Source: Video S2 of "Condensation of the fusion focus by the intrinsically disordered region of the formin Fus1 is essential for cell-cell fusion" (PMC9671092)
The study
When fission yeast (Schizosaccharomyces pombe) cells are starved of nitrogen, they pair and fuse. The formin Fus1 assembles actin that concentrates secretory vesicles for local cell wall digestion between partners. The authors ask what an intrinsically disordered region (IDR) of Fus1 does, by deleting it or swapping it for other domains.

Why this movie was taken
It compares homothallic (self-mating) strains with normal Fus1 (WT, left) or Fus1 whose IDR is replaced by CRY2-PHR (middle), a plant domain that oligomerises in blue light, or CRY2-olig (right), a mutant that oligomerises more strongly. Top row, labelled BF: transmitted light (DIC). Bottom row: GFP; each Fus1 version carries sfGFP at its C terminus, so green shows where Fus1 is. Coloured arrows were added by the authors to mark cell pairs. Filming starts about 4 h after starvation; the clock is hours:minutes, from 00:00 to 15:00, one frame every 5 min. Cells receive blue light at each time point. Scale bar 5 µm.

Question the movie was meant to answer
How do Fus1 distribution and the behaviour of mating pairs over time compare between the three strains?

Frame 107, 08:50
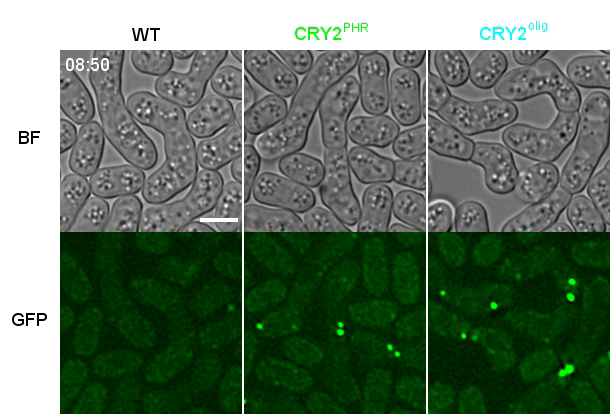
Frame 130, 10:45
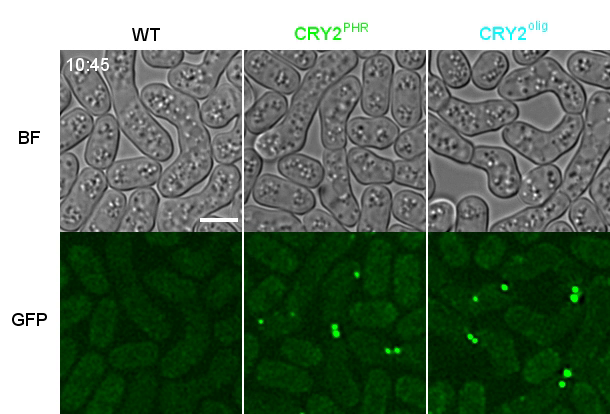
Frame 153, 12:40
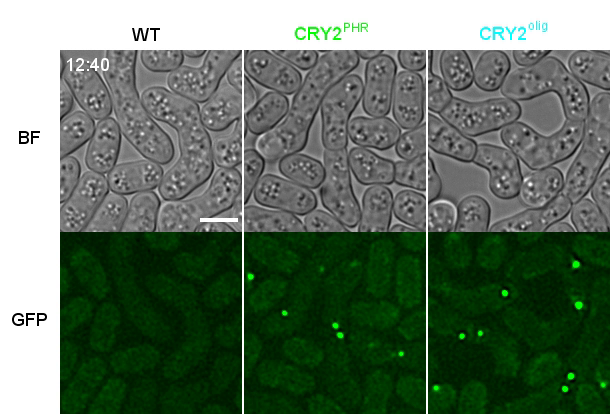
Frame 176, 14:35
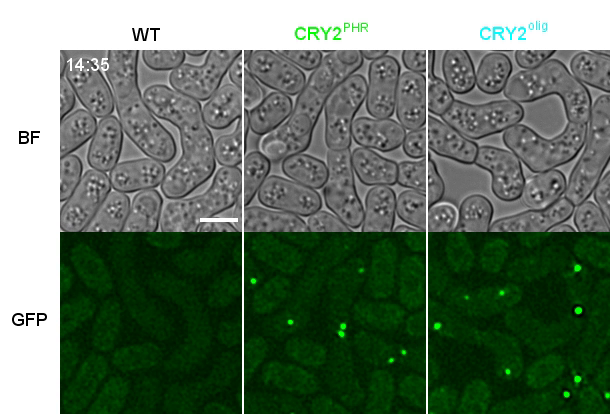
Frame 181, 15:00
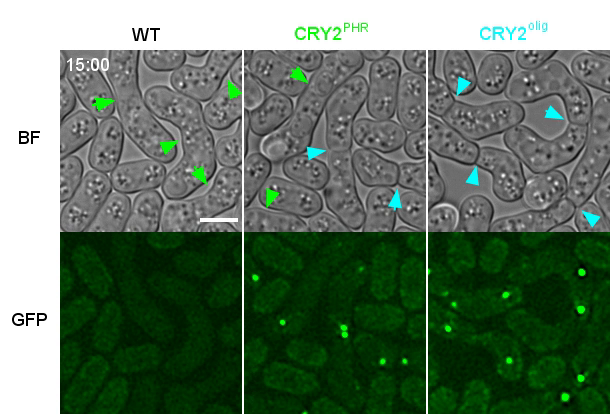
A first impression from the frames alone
Both partners abandon the contact in sequence and hold Fus1 at their far ends. Seen: at 12:40 two Fus1 clusters flank the contact. By 12:50 one has moved several µm into its own cell. The other stays nearer the wall until at least 13:15, then is well inside its cell by 13:40 and far from the wall by 14:05-14:35. The notes report the double departure but not its staggered order. Known: pheromone signalling between partners stabilises polarity. Inference: once one cell moves its secretion site away, its partner may lose local pheromone and give up too, so the stall could end by a sequential breakdown of mutual signalling. Two independent departures are also possible with a single case.

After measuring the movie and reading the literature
Stuck fusion clusters drift off, not in concert
In one stalled yeast pair the two fusion-protein clusters did leave the shared wall about 35 minutes apart, but in four other stalled pairs a cluster moved away seven times and its partner never followed beyond 2 µm, so the movie gives no sign that one departure triggers the other.

The idea that one partner's departure makes the other give up could not be tested directly: there is no ablation, no polarity or pheromone marker, and only one pair in which both clusters finally left. The tests that could be run went against it.

Fission yeast partners that cannot fuse keep a cluster of the formin Fus1 on each side of their shared wall. In one CRY2-olig pair the left cluster goes from 1.3 µm off the wall at 12:35 to 4.0 µm at 12:50. The right stays within about 1 µm until 13:10, then reaches 3.7 µm by 13:25 and about 5 µm by 13:50. Drift and repeated frames do not explain this. The final departures are about 35 minutes apart.

The tidy sequence does not hold over the full movie. At 12:05-12:10 the right cluster was already 2.8 µm inside its cell while the left was at the wall, and it came back by 12:20. The left then left about 40 minutes after that excursion began, so the order could be read either way. The left cell's far end lies outside the panel, so 'far ends' is shown only for the right cell.

Four other stalled pairs gave seven excursions beyond 2 µm. The partner followed beyond 2 µm in none of the seven, and the cluster came back in six. Most were short. The two long ones matter most: in CRY2-olig pair P1 the upper cluster stayed away for the last 165 minutes, and in a CRY2-PHR pair one cluster was away about 115 minutes; both partners stayed at the wall apart from one frame at 1.53 µm. Against my reading, both clusters of pair P2 were drifting out together, by 1.6-1.7 µm, as the movie ended.

In the CRY2-PHR pair a faint Fus1 spot sat at the abandoned wall while the main cluster was away, brighter than mirrored control positions in 8 of 8 frames. I infer that the cell may still have marked the contact; this is one case. Figure 4 shows little myosin V or linear actin on these foci, so a moved cluster need not mean a moved secretion site.

The best-supported account, for the pairs counted here, is separate detachment of stiff, poorly active clusters. The mechanism is inferred. The paper already states that foci in unfused pairs detach in each partner, citing this video, and blames excess aggregation. Close-range pheromone does matter for fusion, so the reader's idea is plausible but unsupported. Interest is low.

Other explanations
(A) Sequential loss of mutual pheromone signalling (reader's idea), about 12%. FOR: 35-min order in 1 of 1 pair with both clusters finally gone; nearby pheromone is needed for fission yeast fusion (PMC3713066). AGAINST: 0 of 2 long absences and 0 of 7 excursions were followed; cluster position is not shown to be the secretion site, as Myo52 and Cdc8 are low on these foci. In the PHR right pair a faint spot sat on the abandoned side of the wall from 12:20 to 12:55 (GFP 92-110; mirrored position 46-64, perpendicular positions 32-66, 8 of 8 frames), fixed while the bright partner cluster moved. It is not a symmetric deconvolution ring. It suggests that cell still marked the contact (1 of 1 case; P3 showed no stable spot).
(B) A shared late cause (age, starvation, falling pheromone response), about 15%. FOR: the lasting departures fall after 11:00 and P2 loosens on both sides at the end. AGAINST: P2 also had an excursion at 8:10; P1's lower cluster stayed to the end.
(C) Drift, projection or tracking artefact, about 3%. AGAINST: moves of 3-5 µm, negligible drift, clusters visible frame by frame.

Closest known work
Nearest: PMC9671092 (source, opened) reports detachment in each partner; what is left is only order, lag and return of clusters, visible in its own video. 
PMC3713066 (opened, passages): M-factor secreted close by is needed for fusion and polarity; supports the premise, nothing on stalled pairs or Fus1 clusters. 
PMC6070293 (opened, passages): Cdc42/Ras1 patches appear, disappear and stabilise near a partner; same general idea, but before pairing, not late Fus1 aggregates. 
PMC10569529 and PMC9027094 (abstracts only): budding yeast polarity-site movement. 
PMC7565336 (abstract only): CRY2 clustering of Cdc42 in fission yeast, non-mating. 
Checks returned no paper on lags between partners' departures.

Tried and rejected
Automatic spot linking in the P3 box mixed in neighbouring-cell spots, so P3 was tracked separately; two P3 frames (11:55, 12:00) were mis-assigned (right spot read as left) and are not used. My earlier rough estimate that a chance follow-on within 35 min has about 25% probability came from 3 departures in one cell and is not relied on. The upper-left pair (P4) was dropped because its partner runs off the panel and the lower cell holds several clusters; in it the lower cluster left hours before its partner's went out of view, so it could fit either account. I earlier treated P2 and the central PHR pair as untestable; a check counts their short excursions. Residual Fus1 at the abandoned P3 wall: nothing stable until faint speckle in the last frames. A shuffled-pair lag test was not run: only one pair shows both clusters finally leaving, so there is no set of lags to shuffle.

